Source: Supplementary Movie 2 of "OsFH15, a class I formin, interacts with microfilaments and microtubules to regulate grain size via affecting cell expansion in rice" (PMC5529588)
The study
The authors study OsFH15, a class I formin of rice (Oryza sativa), in plants with altered levels of the gene and in test-tube assays with purified proteins. Formins are actin-regulating proteins; their FH1 domain can bind profilin or actin/profilin complexes, and their FH2 domain acts on actin.

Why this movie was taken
It is one of the purified-protein assays; no cells are filmed. Actin from rabbit muscle (0.4 µM, 30% labelled with Oregon green) assembles while imaged by total internal reflection fluorescence microscopy (TIRFM). Green is labelled actin; formin and profilin are not labelled. Three panels, left to right: actin alone; actin + FH1FH2 (200 nM, a recombinant OsFH15 fragment containing both domains; the legend prints "200 nm"); actin + FH1FH2 (200 nM) + OsPRF1 (2.0 µM, a rice profilin). The printed clock runs from 0 to 1370 s in each panel. No scale bar is visible and no scale is stated.

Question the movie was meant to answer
How does actin assembly over time compare among the three conditions, in the filaments that appear and in how they grow?

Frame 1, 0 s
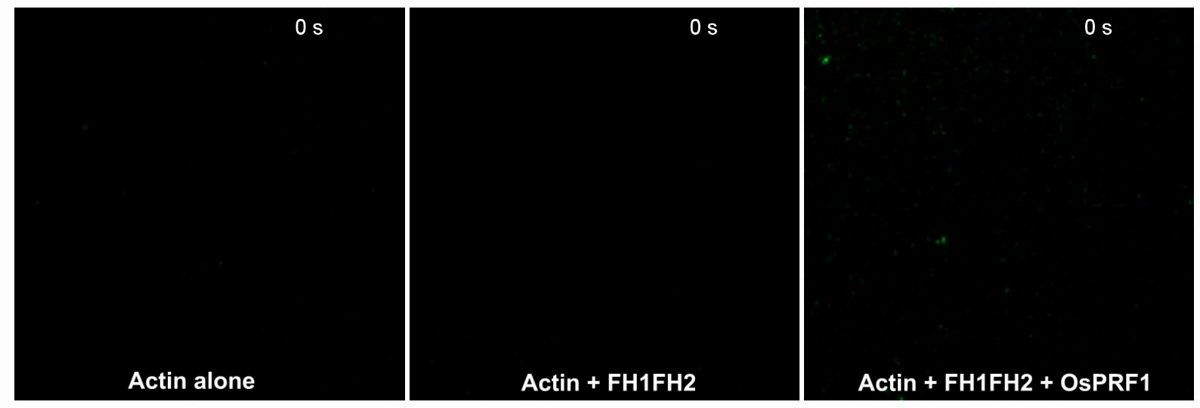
Purified actin monomers are at the start of assembly, and no filament is visible in any condition. Actin alone must first form a small nucleus, an unstable and therefore rare step, especially at 0.4 µM; once a nucleus exists, it elongates mainly from its fast-growing barbed end. In other formins, an FH2 dimer stabilises nuclei and then rides the barbed end, often slowing its growth, while the flexible FH1 domain captures profilin-actin and feeds it to that end. Profilin by itself suppresses spontaneous nucleation and blocks addition at pointed ends, and here OsPRF1 is in fivefold excess over actin. The three mixtures therefore separate two things: how many filaments start, and how fast each one grows.

TIRF illuminates only a thin layer at the glass, so freely diffusing labelled monomers give little signal and the actin-alone and FH1FH2 fields are nearly dark. The mixture with OsPRF1 already has scattered faint puncta and a few brighter ones. These could be short oligomers or early nuclei, but also aggregates or actin stuck to the glass, and any delay between mixing and imaging is unknown. Only elongation from these spots would identify them as growing filaments; formin and profilin themselves are invisible.

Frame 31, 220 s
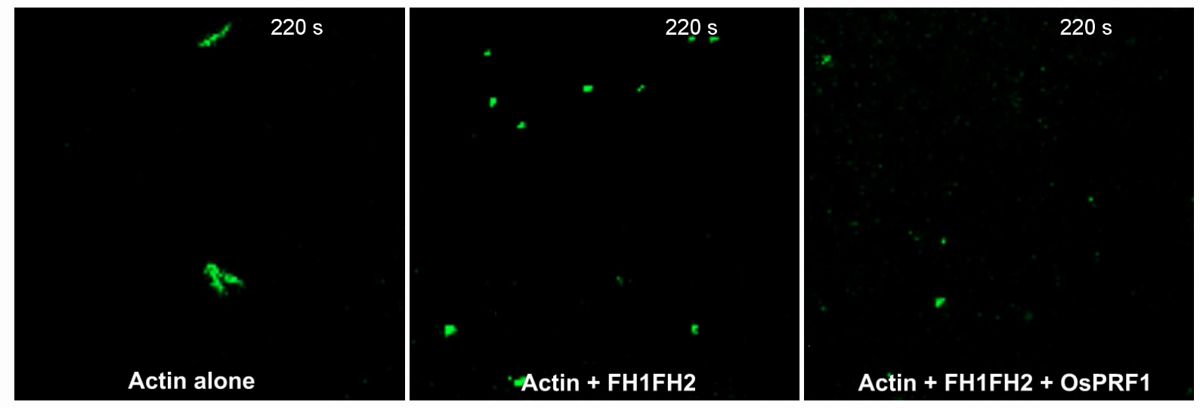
Actin alone has passed its nucleation barrier at very few sites, and what starts there elongates. Two linear structures are faintly present by 80 s; the upper one then lengthens, and the lower one gains a second arm that extends through 220 s. With no branching factor present, that fork is probably two filaments meeting or lying across each other.

With FH1FH2, actin instead makes more, shorter objects: a few compact spots at 80 s, about ten by 220 s, none clearly a line. Several hold their position while others come and go, so some are attached and some may only be visiting the glass. This fits FH2 stabilising nuclei while slowing their barbed ends, although formin-bound actin clusters could look the same.

With OsPRF1 added, actin still shows only flickering puncta and a few brighter spots, with no sustained elongation. Profilin-bound actin may be limiting new starts, but any FH1-driven acceleration is not visible yet.

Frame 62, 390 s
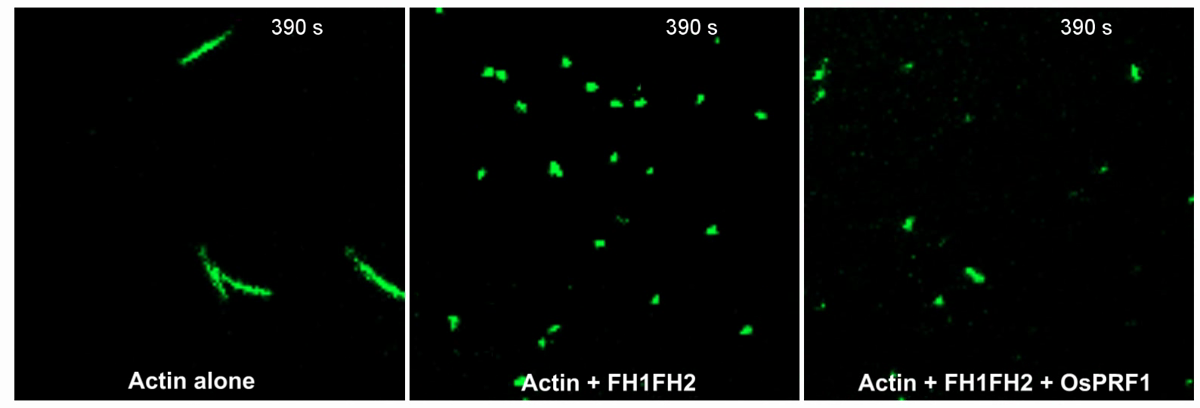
Actin alone keeps adding subunits to a few filaments. The upper one lengthens by roughly half, almost entirely at one end, which is probably the barbed end. In the fork, one arm extends while the other barely changes, which supports two overlapping filaments. The third filament was not born here: it appears at 250 s already long and faint, then swings and brightens by 260 s, so it probably formed in solution and settled onto the glass.

FH1FH2 more than doubles its actin objects to just over twenty, rising throughout and fastest after 350 s, yet none becomes a clear filament. One long-lived spot changes outline in place, as a short tethered filament might, while others come and go. Abundant starts with poor elongation still fit FH2 nucleating and then slowing barbed ends, though landing from solution also adds to the count.

With OsPRF1, a few larger objects appear late, including one short rod at 390 s. These may be the first filaments, but sustained elongation is not yet shown, and one older spot has stayed compact.

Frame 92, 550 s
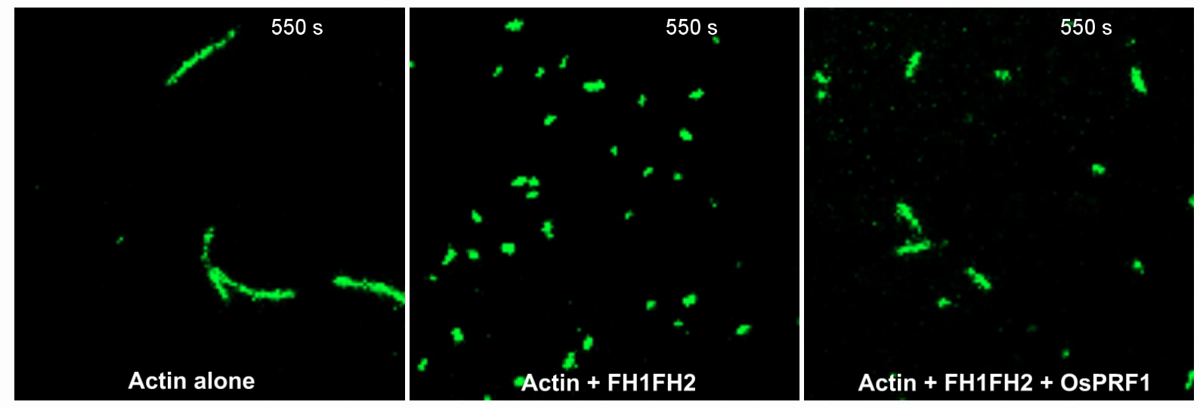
With OsPRF1, actin is now clearly elongating from formin-containing starts. Three compact objects present at 390 s draw out in place into short rods, and the earlier rod lengthens by about a third, so at least some of those spots were young filaments rather than aggregates. Each gains its length mainly at one end. Another rod appears at 450 s already elongated, drifts over the glass, then is held from 470 s and swings about that site, so it probably formed in solution and became tethered. FH1 delivery of profilin-actin to FH2-held barbed ends would explain this, but these rods gain no more length than actin alone, so the gain so far is relative to FH1FH2 without profilin.

Without OsPRF1, FH1FH2 raises its count further, to around thirty, yet its actin stays compact and many objects still come and go. Many starts and little elongation fit strong nucleation with slow barbed ends.

Actin alone makes one possible late start, a speck that appears at about 540 s near the fork. Its upper filament lengthens by nearly half, again mainly at the same end, and the fork's long arm extends while its short arm stalls. The third filament mainly swings.

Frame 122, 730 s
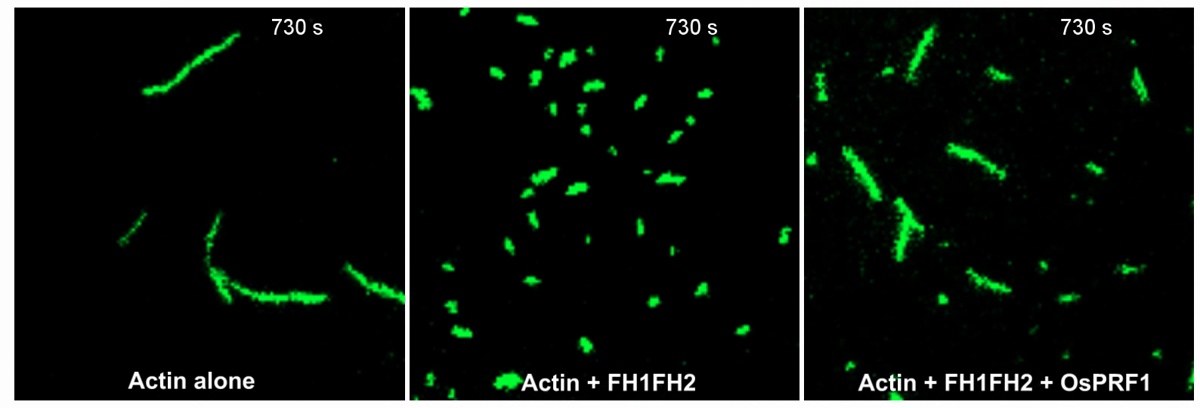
With OsPRF1 present, actin gains filaments both by elongation on the glass and by capture from solution. The uppermost rod roughly doubles in length, and between 540 and 650 s it lengthens about one and a half times as fast as the upper filament of actin alone, before slowing. The lowest one grows by about half, while others barely lengthen. Two more rods appear already long, at 580 and 660 s, then swing and extend a little, so they probably nucleated in solution and were then tethered. The new fork forms when a pivoting rod swings across its neighbour, so it is not a branch. FH1-delivered profilin-actin could be relieving FH2's slowing and, in one rod for about two minutes, driving growth faster than a free end.

FH1FH2 without OsPRF1 holds about forty compact objects. Around half of their sites stay occupied throughout, while other objects come and go. A few are slightly elongated, and one of these stays put from 670 s, suggesting short filaments with slow barbed ends.

Actin alone extends its upper filament by about a third, at the same end, along with the fork's long arm. The speck near the fork becomes a thin filament, so it was probably a late nucleation.

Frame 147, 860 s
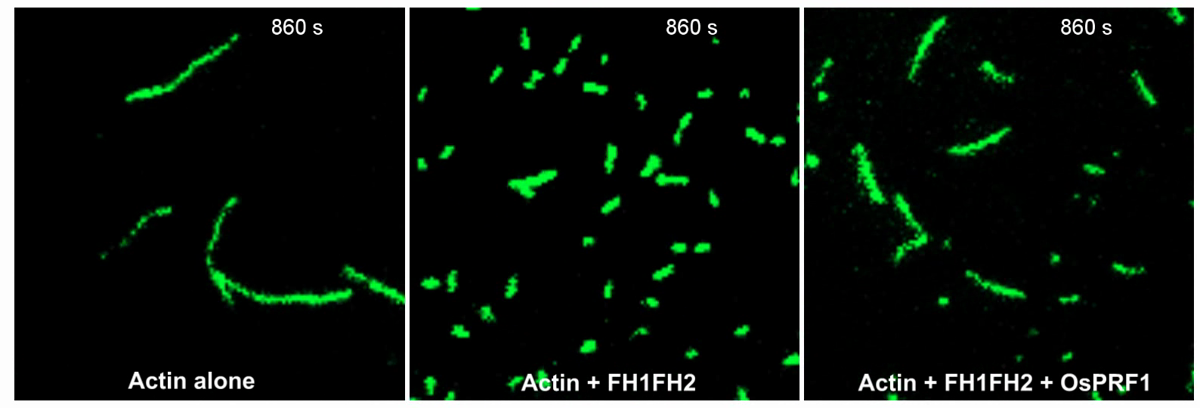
Actin alone keeps elongating its few filaments steadily. The upper one gains about a sixth, again at the same end and at nearly its earlier rate, so monomer is not yet noticeably depleted. The late-nucleated filament roughly doubles its visible extent. The fork's long arm and its upper end both extend while the short arm stays put, which fits two overlapping filaments, each with its own barbed end. The long arm's tip begins to touch the swinging third filament from about 820 s.

With OsPRF1, growth is uneven. The uppermost and lowest rods gain about a fifth to a quarter, the shorter rods near the right lengthen by a third to a half, and the two thickest mostly swing. The fork separates, then its pivoting rod touches its neighbour again, confirming it is not a branch. None of these gains exceeds that of actin alone over the same time.

FH1FH2 without OsPRF1 holds more than forty short objects with continuing turnover. The persistent one barely lengthens; its larger outline now is contact with a neighbour. Slowed barbed ends still fit, but so many starts may also be sharing out the monomer.

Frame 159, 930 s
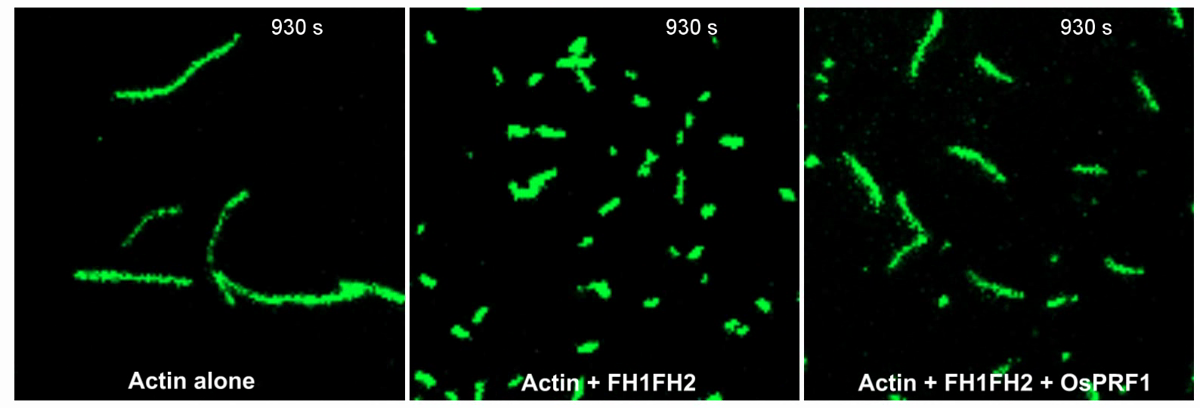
Actin alone gains a long filament from solution rather than from the glass. It appears at 910 s already long and bright across the late-nucleated filament, then swings clear by 930 s, so it probably nucleated and grew out of view before being tethered. The upper filament still extends at its usual end, by just under a tenth, and the fork's upper end also lengthens. The fork's long arm lies against the third filament from 890 s; that is contact, not necessarily end-to-end annealing.

With OsPRF1, actin adds mainly to short filaments: one rod near the right and another near the bottom each draw out to about one and a half times their length, and a few others gain modestly. The longer rods barely lengthen, and one simply pivots about an end, showing attachment at a single point.

FH1FH2 alone keeps more than forty short objects. About half of their sites stay occupied throughout, while other objects visit briefly. One short rod holds its place and length, so turnover at the glass cannot explain its lack of growth; slowed barbed ends or shared-out monomer could.

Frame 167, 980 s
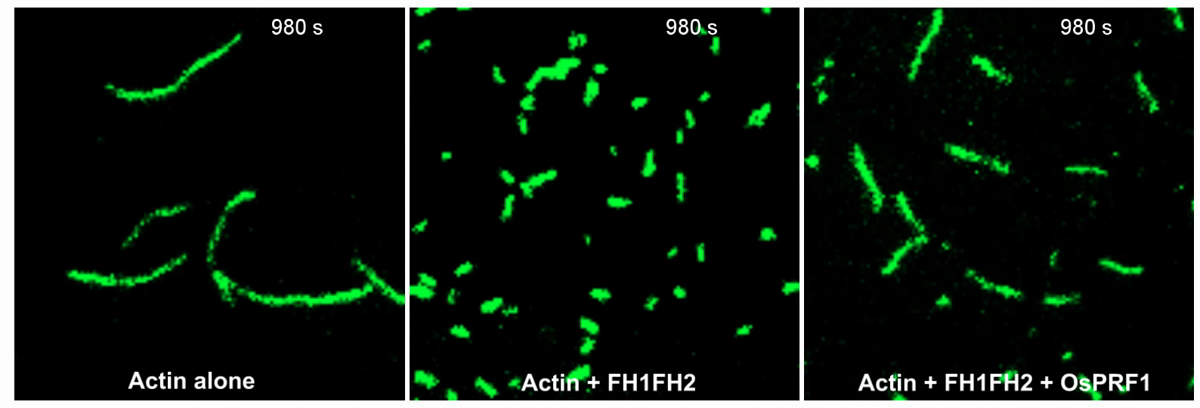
The system mostly reorients over this interval, with only small gains in length. In actin alone, the upper filament adds about a twentieth at its usual end, close to its earlier pace, so monomer is not clearly depleted. The newly captured filament bends as its free end swings, showing that only part of it is held. The third filament sweeps away from the long arm's tip, exposing two separate ends, so their contact was not end-to-end annealing.

FH1FH2 keeps forty to fifty short actin objects. One rod turns by about a quarter-turn and back while its middle stays put and its length does not change, as expected of a tethered short filament. Several neighbours also hold their sites while changing orientation, although others do come and go. These persistent starts with little growth still fit slow, FH2-held barbed ends, or shared-out monomer.

With OsPRF1, short rods near the right gain perhaps a tenth, while most others mainly pivot. Profilin-driven acceleration beyond actin alone is not visible in these 50 s.

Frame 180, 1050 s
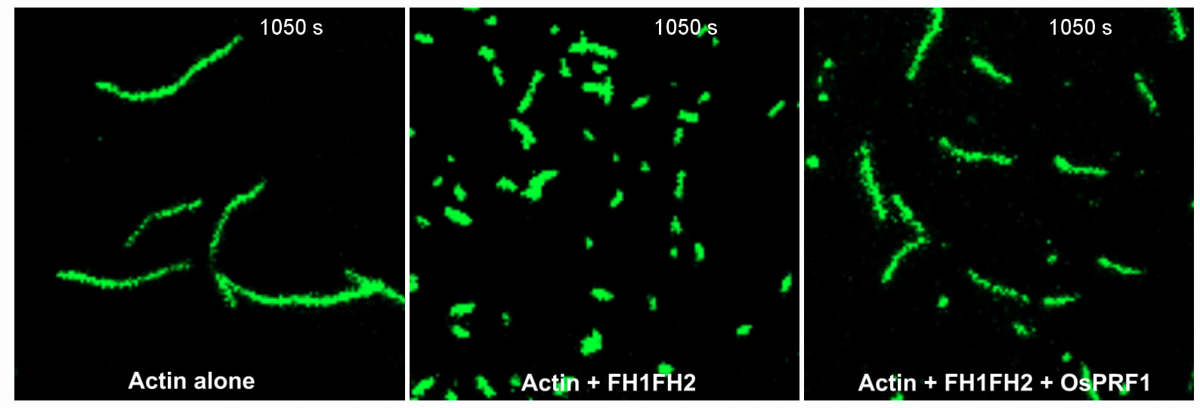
Actin alone is still elongating at its few free ends. The upper filament gains roughly a twentieth at its usual end, the late-nucleated filament about a sixth, and the fork's upper end also advances. The captured filament bows and straightens while its outer end extends, so a tethered filament is still adding subunits. The third filament swings back across the long arm's tip, which is renewed contact, not a branch.

FH1FH2 keeps about fifty short actin objects. The longest at 980 s comes apart into separate pieces by 1000 s, so it was probably several short filaments touching, although severing cannot be ruled out. The persistent rod holds its length and only merges visually with a neighbour. A slim, longer outline at 1050 s was absent at 1040 s, so it was either captured or made by short filaments lining up, not grown in place.

With OsPRF1, the rod near the right gains about a third, mostly at one end, and the central rod about a tenth. The first of these adds slightly more length than the upper filament of actin alone, which fits profilin-actin relieving FH2's slowing, although one pivoting rod over 70 s is weak evidence for anything faster than a free end.

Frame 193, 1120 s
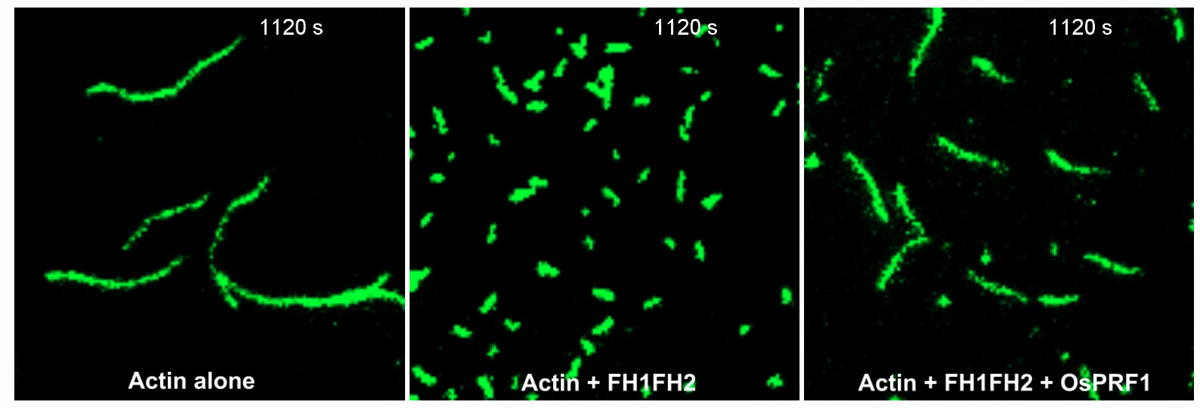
The OsPRF1 mixture is now elongating some filaments about as fast as actin alone, from more starts. The lower-right rod gains about a quarter, the rod near the right about a tenth, and the lower-left rod extends steadily at its lower end, each mostly at one end; the best absolute gains are similar to those on the free filaments of actin alone. That fits FH1-delivered profilin-actin offsetting FH2's slowing. Two lower rods look continuous at 1080 to 1090 s but are separate at 1120 s, so they touched rather than annealed.

In actin alone, the upper filament gains just over a twentieth at its usual end, and the late-nucleated and captured filaments each about a tenth. Monomer is still available, and the third filament just pivots across the long arm.

FH1FH2 holds fifty to sixty short objects, regrouping constantly, while one rod keeps its site and length. The slim outline of 1050 s is half as long by 1060 s, so it was more likely a tethered short filament briefly aligned with a neighbour. Short, persistent filaments still fit slow barbed ends or shared-out monomer.

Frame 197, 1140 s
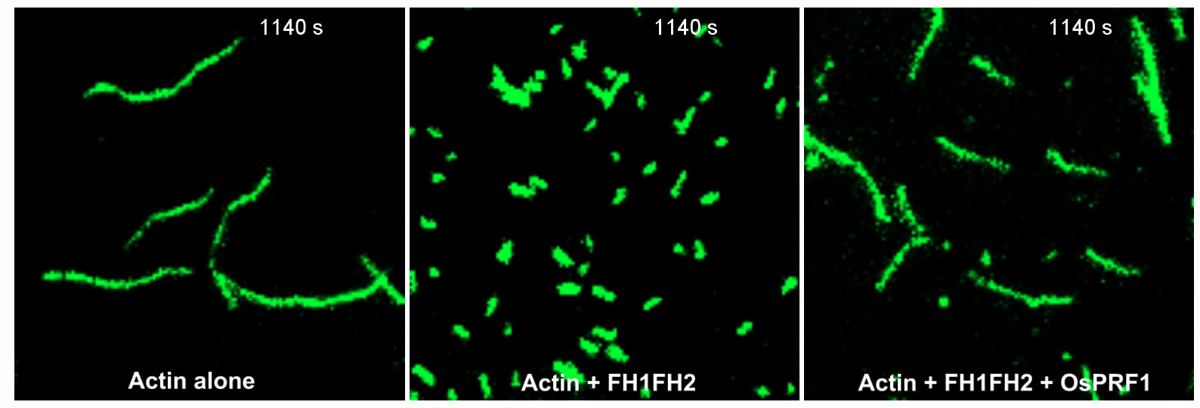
With OsPRF1, actin gains its longest filament so far by capture rather than growth on the glass. It is absent at 1130 s and at 1140 s lies across the older upper-right rod, whose fixed end still protrudes beside it. The newcomer is roughly twice the length of most rods here, so it probably elongated in solution. If so, the tethered rods may underestimate what profilin-fed, formin-held ends can do, although its age is unknown, and its thick middle is at least partly overlap with the rod beneath. The left-hand rod also seems to double, but a separate filament entered beside it at 1130 s, so the continuous line is contact or overlap. The two lower rods touch again; annealing remains unproven.

FH1FH2 alone keeps more than fifty short actin objects. One cluster near the bottom forms at 1130 s and separates by 1140 s, while another gathers near the top, so larger outlines reflect contact rather than elongation.

In actin alone, free ends advance only slightly, and the third filament pivots more steeply across the long arm.

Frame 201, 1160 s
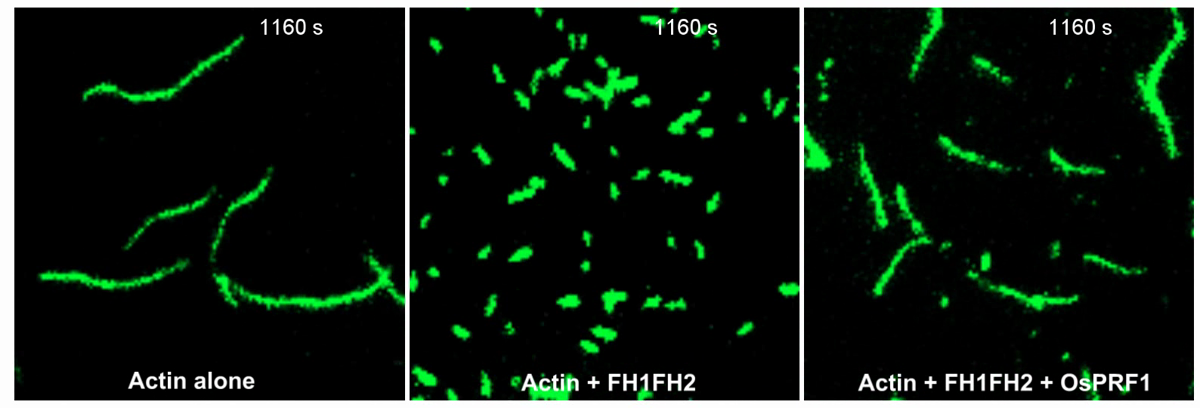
Actin filaments now mostly flex, meet and part, with little measurable growth in 20 s. With OsPRF1, the apparent doubling of the left-hand rod comes undone by 1150 s, leaving the rod at about its earlier length and a separate filament at the field edge, so it was contact, not elongation or annealing. The large captured filament bows, then kinks by 1160 s around a middle point while its upper arm swings into a short filament at the field's top edge. The kink sits where it crosses the older upper-right rod, whose fixed end still protrudes there. Contact with that tethered rod may hold it, and their overlap explains at least part of the thick middle. Its longer outline is partly contact, so it cannot yet give a growth rate for profilin-fed ends.

FH1FH2 without profilin still holds about sixty short objects. One cluster near the top breaks into separate pieces by 1150 s, while its neighbour compacts and then spreads, consistent with mobile short filaments touching rather than lengthening.

In actin alone, changes at free ends barely exceed frame-to-frame flicker.

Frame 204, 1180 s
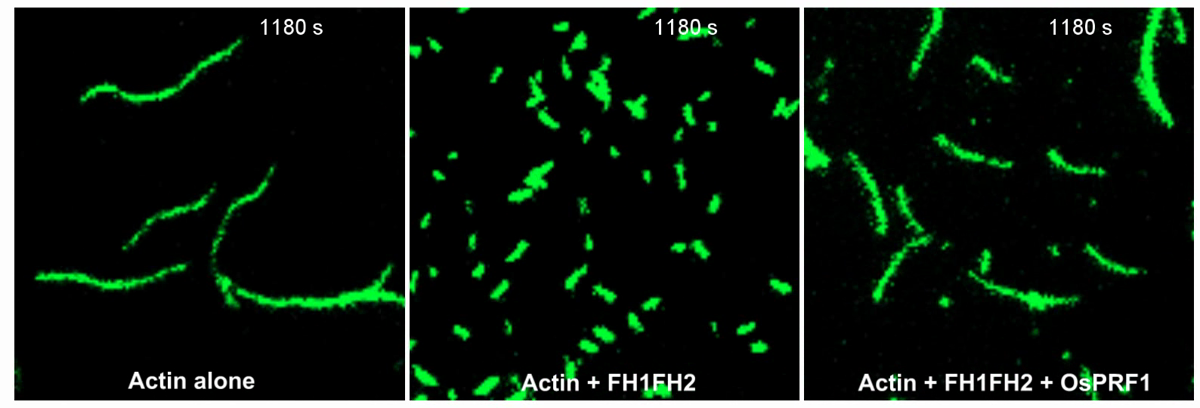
Thermal swinging, sliding and contact dominate this interval, and little of the change in outline is new actin polymer. With OsPRF1, the large captured filament loses its kink within 10 s and parts from the short filament at the field's top edge, while its lower end shifts back by about a fifth of its visible length. Its middle still lies over the older upper-right rod, whose fixed end protrudes at the side, so a loose crossing contact fits better than a fixed mid-length tether. Sliding partly out of the field would explain the shift better than depolymerisation. The left-hand rod mainly bows, and the central rod gains at most a few percent.

In FH1FH2 without profilin, a short rod meets the pair beside it, forms a V, then turns, while the top cluster regroups. The roughly sixty objects stay short.

In actin alone, the third filament swings down alongside the long arm, whose tip now protrudes like a branch. The captured filament's outer end advances slightly over the interval, consistent with continued addition.

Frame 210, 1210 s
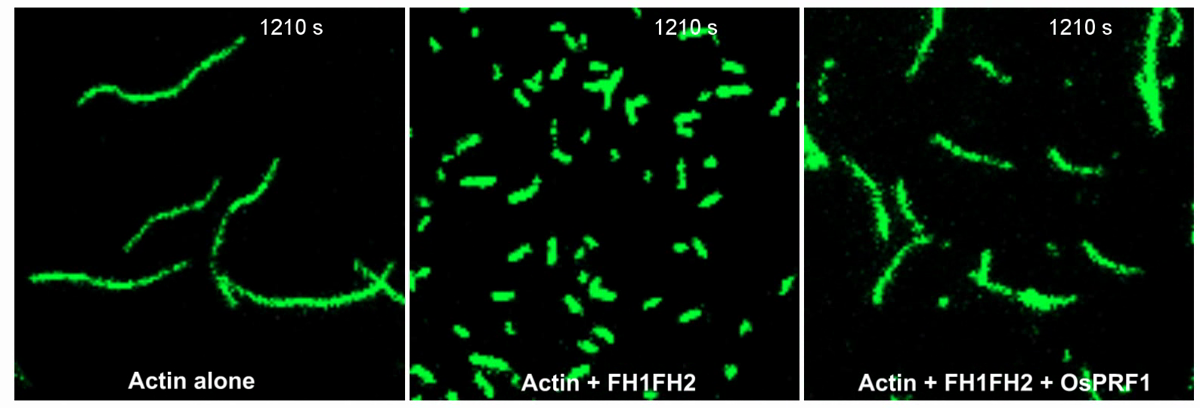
Actin alone and the OsPRF1 mixture both show slight elongation over this interval. In actin alone, the fork's upper end and the outer end of the filament to its left both advance a little, so monomer is still being added. The third filament swings up and down until it crosses the long arm's tip as an X, confirming that the branch-like tip was an overlap.

FH1FH2 without OsPRF1 still holds about sixty short actin objects, and several stay put. One rod turns toward horizontal by 1190 s, then keeps that site and length, while a pair of rods below it barely changes. Longer outlines near the bottom at 1190 s and to the right at 1200 s resolve within 10 s, so these were short filaments aligning or visiting. Their failure to lengthen while attached still fits slow, FH2-held barbed ends or shared-out monomer.

With OsPRF1, the left-hand rod's lower end reaches outward by about as much as the best actin-alone end, although bending could contribute. The large captured filament flexes and straightens, and a short neighbour touches the lower rod. Most rods add no measurable length, but 30 s is too brief to infer a stall.

